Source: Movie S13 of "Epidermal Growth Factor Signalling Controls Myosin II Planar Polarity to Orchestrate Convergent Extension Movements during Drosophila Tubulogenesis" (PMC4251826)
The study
The authors film the embryonic Malpighian (renal) tubules of Drosophila, single-layered epithelial tubes, during the stages when they change shape. They alter signalling or the motor protein Myosin II and follow cell shape and movement.

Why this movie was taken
It is a Myosin II perturbation, for comparison with control tubules. In a living stage 14 embryo, the ctB-Gal4 driver expresses in tubule cells a YFP-tagged dominant-negative Zipper (Myosin II heavy chain; YFP-ZipDN) and GAP43::GFP, which marks cell membranes and so outlines. There is one greyscale panel; YFP and GFP apparently appear together in it, so brightness alone may not separate them. The view is of the basal (outer) side of cells of an anterior tubule, anterior left, dorsal up. The green arrow in the first frame marks a cell the authors single out. The clock runs from 00:00 to 12:00 (min:s), 48 frames, roughly 15 s apart if evenly spaced. Scale bar 5 µm. The large bright round structure at lower right is not identified.

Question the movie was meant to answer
How do the basal outlines of tubule cells, and the fluorescent signal within them, behave over time when Myosin II function is disturbed?

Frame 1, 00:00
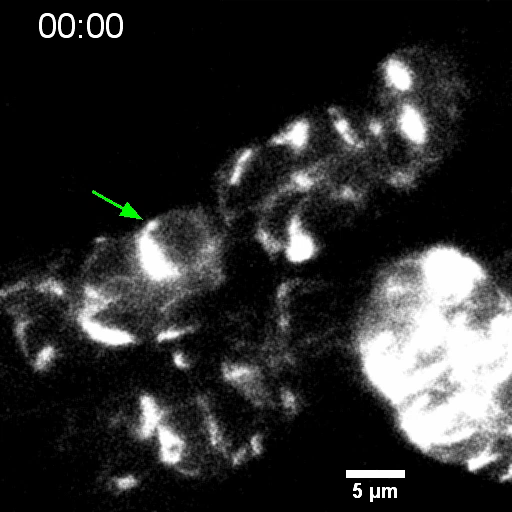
The anterior Malpighian tubule is a single-layered epithelial tube whose cells are seen here from their basal side. At about this stage, tubules normally become longer and thinner by convergent extension, as cells intercalate around the circumference. Myosin II filaments pulling on cortical actin are thought to drive this: in normal tubules, basal myosin gathers in crescents on the proximal cortex of each cell, the side away from the tip cell, and these come and go. The distal tip of an anterior tubule lies posteriorly (PMC3898071), so in the distal limb, probably the one seen here, anterior edges are proximal edges. ZipDN is expected to pair with native heavy chain and make filaments that bind poorly to actin or generate little force. The experiment asks whether signal still accumulates at the cortex, and whether cell outlines still pulse, when that motor is compromised.

At the start, the tubule cells already carry strongly asymmetric cortical signal. The arrowed cell has a thick crescent about 5 µm long along its anterior, probably proximal, edge, while the rest of its outline is faint around a dim interior. Several neighbours also have bars or patches confined to part of their edge. These are probably YFP-ZipDN assemblies, which would mean localisation does not need full motor function, but GAP43::GFP in folded or overlapping membrane could contribute. A single frame cannot show whether the crescents are stable or whether any edge is contracting.

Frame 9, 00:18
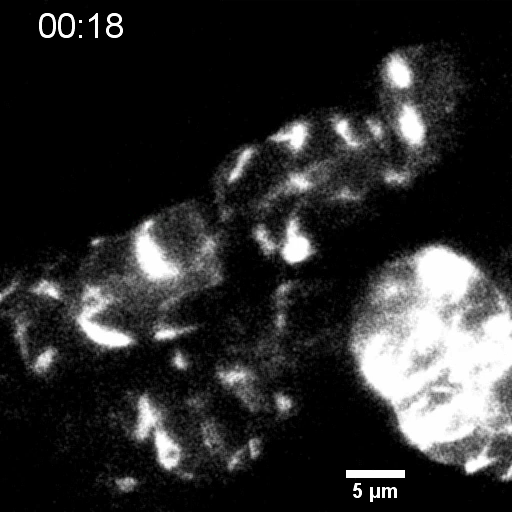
The tubule cells hold their asymmetric cortical signal essentially unchanged over these 18 s. The arrowed cell keeps its thick anterior crescent at about the same length and curvature, still confined to that edge around a dim interior. Its neighbours keep their bars and patches on the same stretches of cortex. The cells and the large round structure shift slightly together, so this is movement of the embryo or the stage and not one cell edge contracting.

The persistence tells us that the crescent is not a momentary fluctuation, but it does not yet separate a stalled assembly from a normal one. In normal tubules a basal myosin pulse probably takes tens of seconds to minutes to build and disperse, so a crescent would look steady over so short a time. If ZipDN filaments cannot generate force or turn over properly, the crescent should outlast a normal pulse without its edge shortening.

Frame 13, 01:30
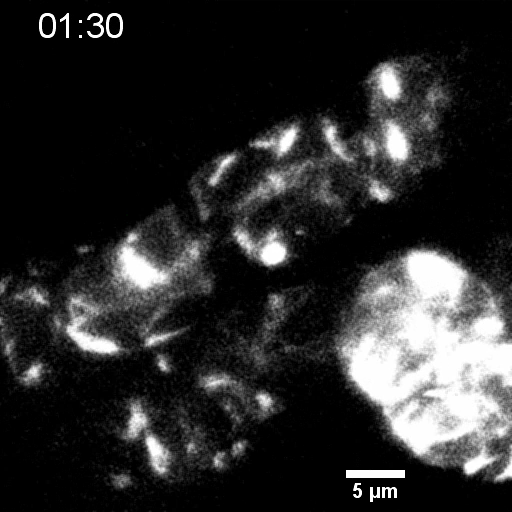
The arrowed cell keeps its crescent on the same anterior cortex through 90 s, at roughly 5 µm long, without clear shortening of that edge. The signal thins a little at the crescent's dorsal tip and stays thick ventrally, so the assembly may be remodelling slightly, but it neither disperses nor spreads into the dim interior. Its ventral neighbour's crescent also persists. This is the result expected if ZipDN assemblies stay at the cortex without pulling effectively, though a slow normal pulse could still look like this.

Smaller changes occur posteriorly along the tubule. One cell's compact patch gradually draws out into a thin, oblique bar, while a stalk above a neighbouring bright spot shrinks and fades. Cortical signal is therefore not completely frozen, although slight tilting through the focal plane could produce both changes. The tubule and the round structure again drift together, with small differences along the tubule that suggest bending or passive displacement; no cells visibly exchange neighbours.

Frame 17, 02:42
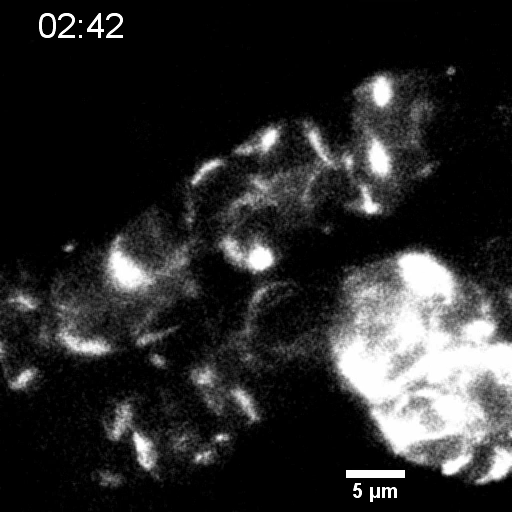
The arrowed cell still holds its signal on the same anterior cortex after 162 s. The crescent has shortened slightly, to about 4.5 µm, with its dorsal end reduced to a thin line and the bulk packed ventrally. No shortening of the cell edge itself is clear. This still fits ZipDN assemblies that stay at the cortex without pulling effectively, but a contracting crescent would also begin by compacting, so a slow pulse is not yet excluded.

Other assemblies are less fixed. The ventral neighbour's crescent keeps its place but dims, mainly after 02:06, and the small loop above it fades. Its filaments may be slowly disassembling, or that cortex may be leaving focus. In the ventral group of cells, a compact spot lengthens into a bar as an adjacent arc breaks into a patch, suggesting local redistribution.

A cell beside the round structure gains a smooth, thin curved outline, probably GAP43-labelled membrane entering focus. The whole tissue drifts anteriorly by about 1 µm, without visible neighbour exchange.

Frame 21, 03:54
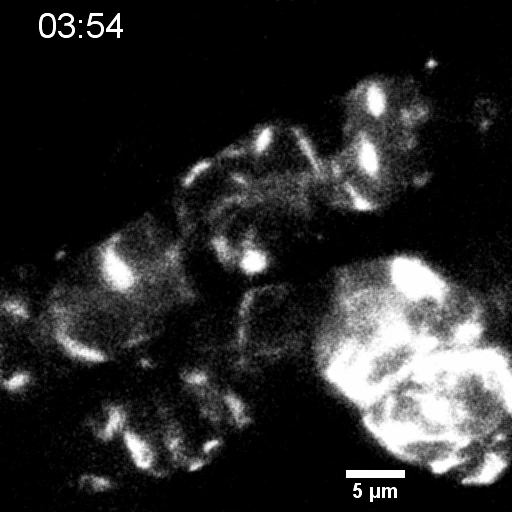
The arrowed cell's assembly compacts without clearly pulling its edge in. Between 02:42 and about 03:18 the crescent loses the ventral tail that curved under the cell and becomes a straighter, oblique bar only about 4 µm long, roughly a quarter shorter than at the start. In control tubules filmed by the same authors, crescents also compact like this, but then disperse, within about 1-2 min of forming. Here the bar stays dense at nearly four minutes. The dim interior behind it fades over the same frames, so tilt through focus could explain the straightening as well as weak contraction. Persistence, more than the lack of shape change, supports ZipDN filaments that localise but turn over or pull poorly.

The ventral neighbour's crescent also persists, so its earlier dimming did not lead to disassembly. In the ventral group, a pair of small posterior spots brightens by about half between 02:24 and 03:36 and joins into a short arc, while the bars anterior to it change little. This is the nearest thing here to a local build-up, though that cortex may simply have come into focus. A thin oblique bar posterior to the ventral neighbour largely fades. The cell beside the round structure shows a sharper, straighter anterior border, probably GAP43-labelled membrane. The tissue drifts a further 0.6-1 µm anteriorly, with no visible neighbour exchange.

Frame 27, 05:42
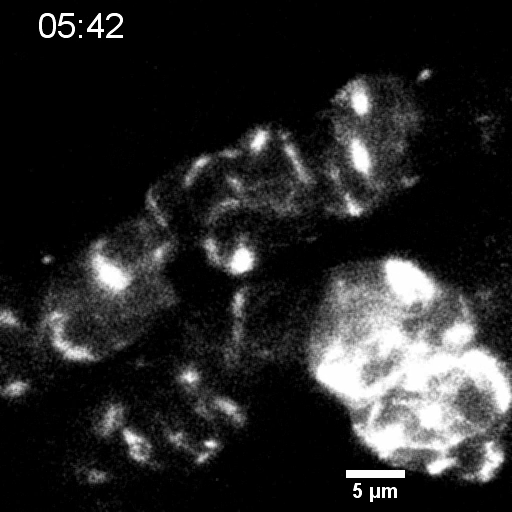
The arrowed cell keeps its ZipDN-like assembly at the anterior cortex, now for 5 min 42 s. The dim interior returns by about 04:30 and the bar regains some of its curve, so the earlier straightening was at least partly reversible tilt. The assembly stays about 4 µm long, thin dorsally and thick ventrally, with no further sustained shortening. Control crescents last about 1-2 min, so this one has outlived a normal pulse severalfold, and stable anchoring with little effective contraction is the better reading.

The ventral neighbour's crescent is remodelling. Its dorsal arm brightens along the anterior edge, turning a shallow arc into a hook. ZipDN may be spreading along that cortex, or the edge may be tilting into focus; the cell shows no matching constriction.

Posteriorly, a short cortical line lengthens up to about 05:06, then becomes patchy, while the two bright bars dorsal to it persist. In the ventral group, the recently brightened spots dim again after about 04:12, and one bar breaks into smaller patches. From 05:06 a thin curved outline appears on the anterior edge of the cell dorsal-posterior to the arrowed one. The cell beside the round structure keeps its straight anterior border while its dorsal curve fades, probably as membrane moves through focus. No neighbour exchange is visible.

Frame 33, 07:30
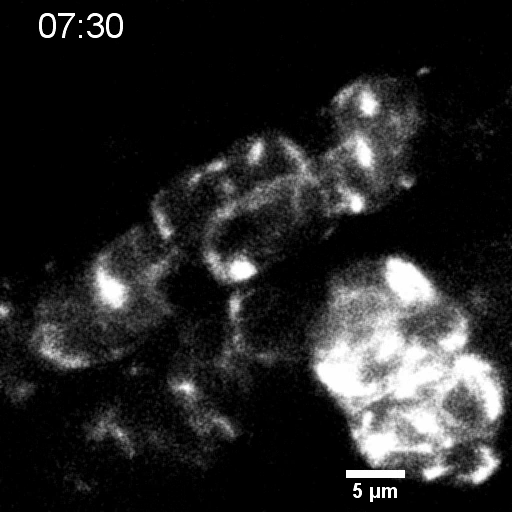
The arrowed cell's ZipDN-like assembly stays anchored to its anterior cortex at 07:30. It is still a thick bar of about 4 µm, with no clear inward pull on the edge.

The cell just dorsal-posterior to it gains a new assembly. The thin curved outline on its anterior edge thickens from about 06:18 into a solid bar and stays, while the older bar on its dorsal side thins into beads. Signal is therefore being redistributed, or brought into focus, on a second anterior, probably proximal, edge. If it is ZipDN, the cells can still choose where to build an assembly without a fully working motor.

The ventral neighbour's crescent dims and becomes more diffuse, losing the sharp dorsal arm seen at 05:42. Its outer edge moves outward by just under 1 µm on the anterior flank but inward by a similar or smaller amount on the ventral flank, relative to the arrowed bar. The cell has therefore shifted or rotated slightly, with neither uniform bulging nor contraction.

Posteriorly, a large cell's short arc extends from about 06:36 into a nearly continuous elongated outline, while the bright cluster at its anterior-ventral corner persists. This is probably GAP43-labelled membrane entering focus. The ventral group meanwhile fades in several places at once, again suggesting a focal shift more than coordinated disassembly. No neighbour exchange is visible.

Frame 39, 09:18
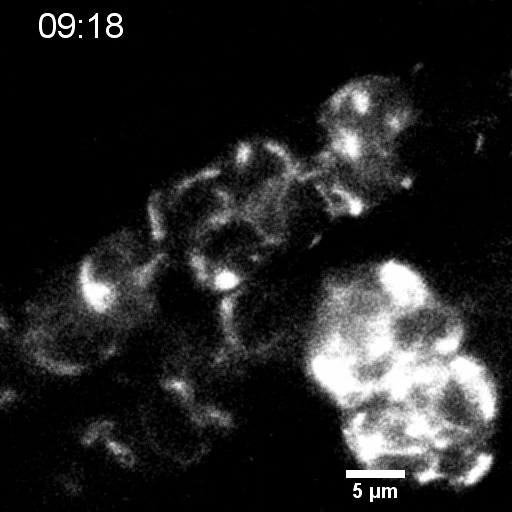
The arrowed cell still keeps its ZipDN-like assembly on the anterior cortex after more than nine minutes. The thin dorsal arm is clearer again, so the bar looks like a crescent about 4-4.5 µm long, and it moves with the tissue instead of being drawn in. This reversal of shape without constriction suggests slow remodelling or tilt, not a completed contractile pulse. The new bar on the anterior edge of the cell dorsal-posterior to it also persists. The ventral neighbour's crescent dims further, but its outer edge stays within about 0.5 µm of its earlier place, so losing this signal neither relaxes nor constricts the cell noticeably.

The large posterior cell changes most. From about 08:24 its elongated dark profile shortens from roughly 8 to 5 µm as diffuse signal fills the posterior part and a faint new border appears. The bright cluster stays at the opposite, anterior-ventral corner, and nothing comparable builds at the new border. An oblique basal surface entering focus is therefore likelier than active constriction, although real shape change is possible. Dorsally, a broken cortical line becomes more continuous. No neighbour exchange is evident.

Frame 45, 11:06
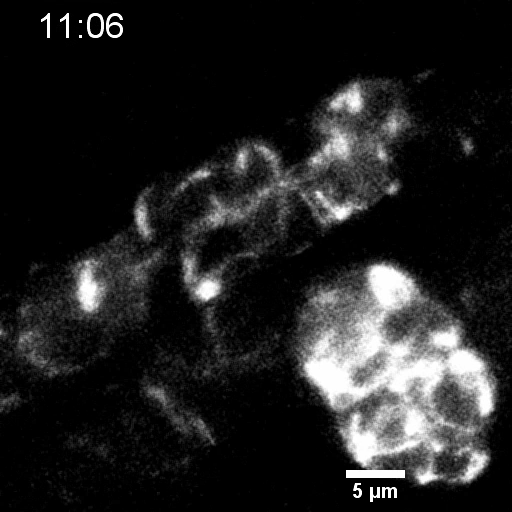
The arrowed cell still holds its ZipDN-like assembly after 11 minutes, but the assembly straightens again. From about 10:12 to 10:48 its curved crescent becomes a compact bar about 4 µm long, as the dim interior behind it fills with diffuse signal. The same pairing of straighter bar and lost interior was seen near 03:18, so repeated tilting through focus is more likely than a contractile pulse. The ventral neighbour's crescent fades to its faintest, at about 10:48, without its cell visibly constricting.

The large posterior cell supports the focal reading of its earlier apparent shortening. Just behind it, a second small rounded profile is outlined from about 09:36 to 10:12 and then blurs, so the faint new border probably belonged to a cell passing through focus. The large cell's diffuse dorsal boundary sharpens into a continuous line, and by 11:06 a thin ventral outline is clear, probably GAP43-labelled membrane.

That cell's anterior-ventral cluster moves about 1 µm closer to the arrowed assembly and a similar distance from the bright assemblies farther along the tubule, whose own distance from the arrowed cell hardly changes. The displacement is local, from passive shear, cell elongation or tilt, and the tubule as a whole is not shortening. The border of the cell beside the round structure fades. In the ventral group, separate patches give way to one thin oblique line. Most of the tissue drifts about 0.5 µm anteriorly, without visible neighbour exchange.

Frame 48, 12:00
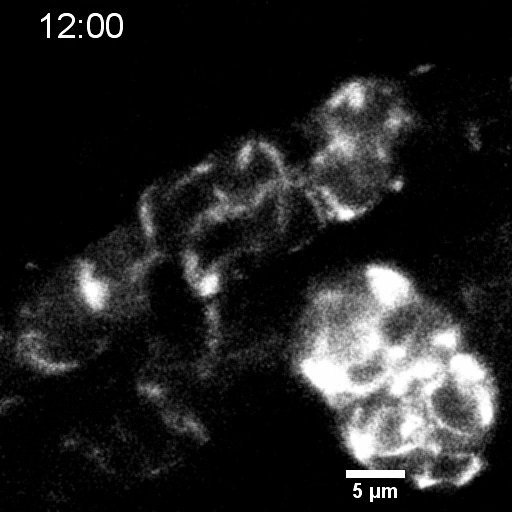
The arrowed cell ends the 12 minutes with its ZipDN-like assembly still on the anterior cortex. The assembly is about 3.5-4 µm long, with a thinner dorsal end and a thick ventral mass, and the edge shows no matching contraction. The ventral neighbour's crescent roughly doubles in brightness from its minimum near 10:48 and sharpens along the same stretch of cortex, while its outer edge moves by only a few tenths of a micrometre. Its earlier fading was therefore not irreversible disassembly; ZipDN may have re-accumulated, or that cortex may have returned to focus.

Dorsal-posterior to the arrowed cell, the bar on the neighbour's anterior edge thins slightly into a longer outline. The large posterior cell's ventral border breaks up while its anterior-ventral cluster persists, and the line ventral to that cluster strengthens. Such mixed, opposite changes fit tilting membrane better than coordinated pulsing.

Across the movie, cortical signal stays polarised with little productive edge shortening and no visible neighbour exchange. In the authors' control tubules, proximal myosin crescents form, compact and vanish within about 1-2 min, so an assembly that lasts 12 min is a real departure from normal behaviour. This supports myosin localisation being separable from effective force generation and turnover, though the shared, partly saturated channel, bleaching and shifting focus limit that conclusion.

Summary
Malpighian tubule cells normally use pulses of basal Myosin II, pulling on cortical actin, to intercalate and lengthen the tube. Here, ZipDN should form filaments that localise but pull poorly. From 00:00 the tubule cells carried dense, probably ZipDN-rich assemblies on restricted stretches of cortex. The arrowed cell kept its assembly on the anterior, probably proximal, edge through 12:00. That assembly compacted from roughly 5 to 4 µm by about 03:18, then changed little in length while shifting between bar and crescent (03:18, 04:30, 09:18, 10:48), without the cell clearly constricting. The cell dorsal-posterior to it gained a new anterior bar after 06:18 that also lasted. The ventral neighbour's crescent formed a hook by 05:42, faded until about 10:48 and partly recovered by 12:00. The large posterior cell kept its anterior-ventral cluster throughout. At the tubule's far posterior, probably distal, end, two bright assemblies lasted beyond 05:42, then became diffuse as outlines appeared. The ventral group faded after a brief local brightening near 03:36. The tissue drifted about 5 µm anteriorly, almost all of it shared with the round structure, and no neighbours visibly exchanged. Focal tilt probably explains many of the outline changes.

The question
Largely for the signal, only partly for the outlines. With Myosin II disturbed, cortical signal stays asymmetric and long-lived, while basal outlines change slowly and irregularly, without evident repeated contraction. The arrowed cell shows this best: its assembly occupies the same anterior cortex at 00:00, 01:30, 05:42, 09:18 and 12:00. In control tubules filmed by the same authors, with labelled myosin light chain, proximal crescents form, compact and vanish within about 1-2 min, so this persistence is abnormal. The ventral neighbour shows that signal can weaken and return (05:42, 10:48, 12:00) without obvious constriction. This fits assemblies that localise but turn over slowly and generate little productive force. The movie cannot prove that: YFP and GFP share a channel, the brightest assemblies are saturated, the field dims by about a quarter, many outlines are faint and tilt mimics shape change. Small or brief contractions remain unresolved, including whether the arrowed assembly's early compaction was one weak, stalled pulse.

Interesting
1. The arrowed cell, its ventral neighbour, its dorsal-posterior neighbour and the large posterior cell all carry assemblies on anterior or anterior-ventral cortex. In the controls, myosin crescents also favour the proximal cortex, which is probably the anterior side here. The cue that places myosin may therefore work independently of contraction. Confidence is moderate, from four cells. Map crescent angles in many cells with spectrally separate membrane and myosin markers, then combine ZipDN with reduced EGFR signalling to see whether the bias is lost.

2. The posterior cell's cluster moves toward the arrowed assembly, from about 12 to 10 µm apart, roughly half of this after 08:24. The rest of this stretch does not shorten: the arrowed cell's distance to the two far-posterior assemblies stays near 25 µm for one and rises from 26 to 27 µm for the other. The change is thus local sliding or elongation of one cell, or tilt, and not compression of the tubule. Confidence is low. Track cells in three-dimensional stacks, with controls, to see whether such slides end in intercalation.

3. Posterior cells exchange compact bright patches for thinner, more continuous outlines (05:42 to 12:00), while the arrowed assembly stays dense. Assembly stability may differ between cells, perhaps with ZipDN level. Confidence is low, because focus or bleaching could contribute. Measure recovery after photobleaching of YFP-ZipDN against its expression level, using a membrane marker in another channel.

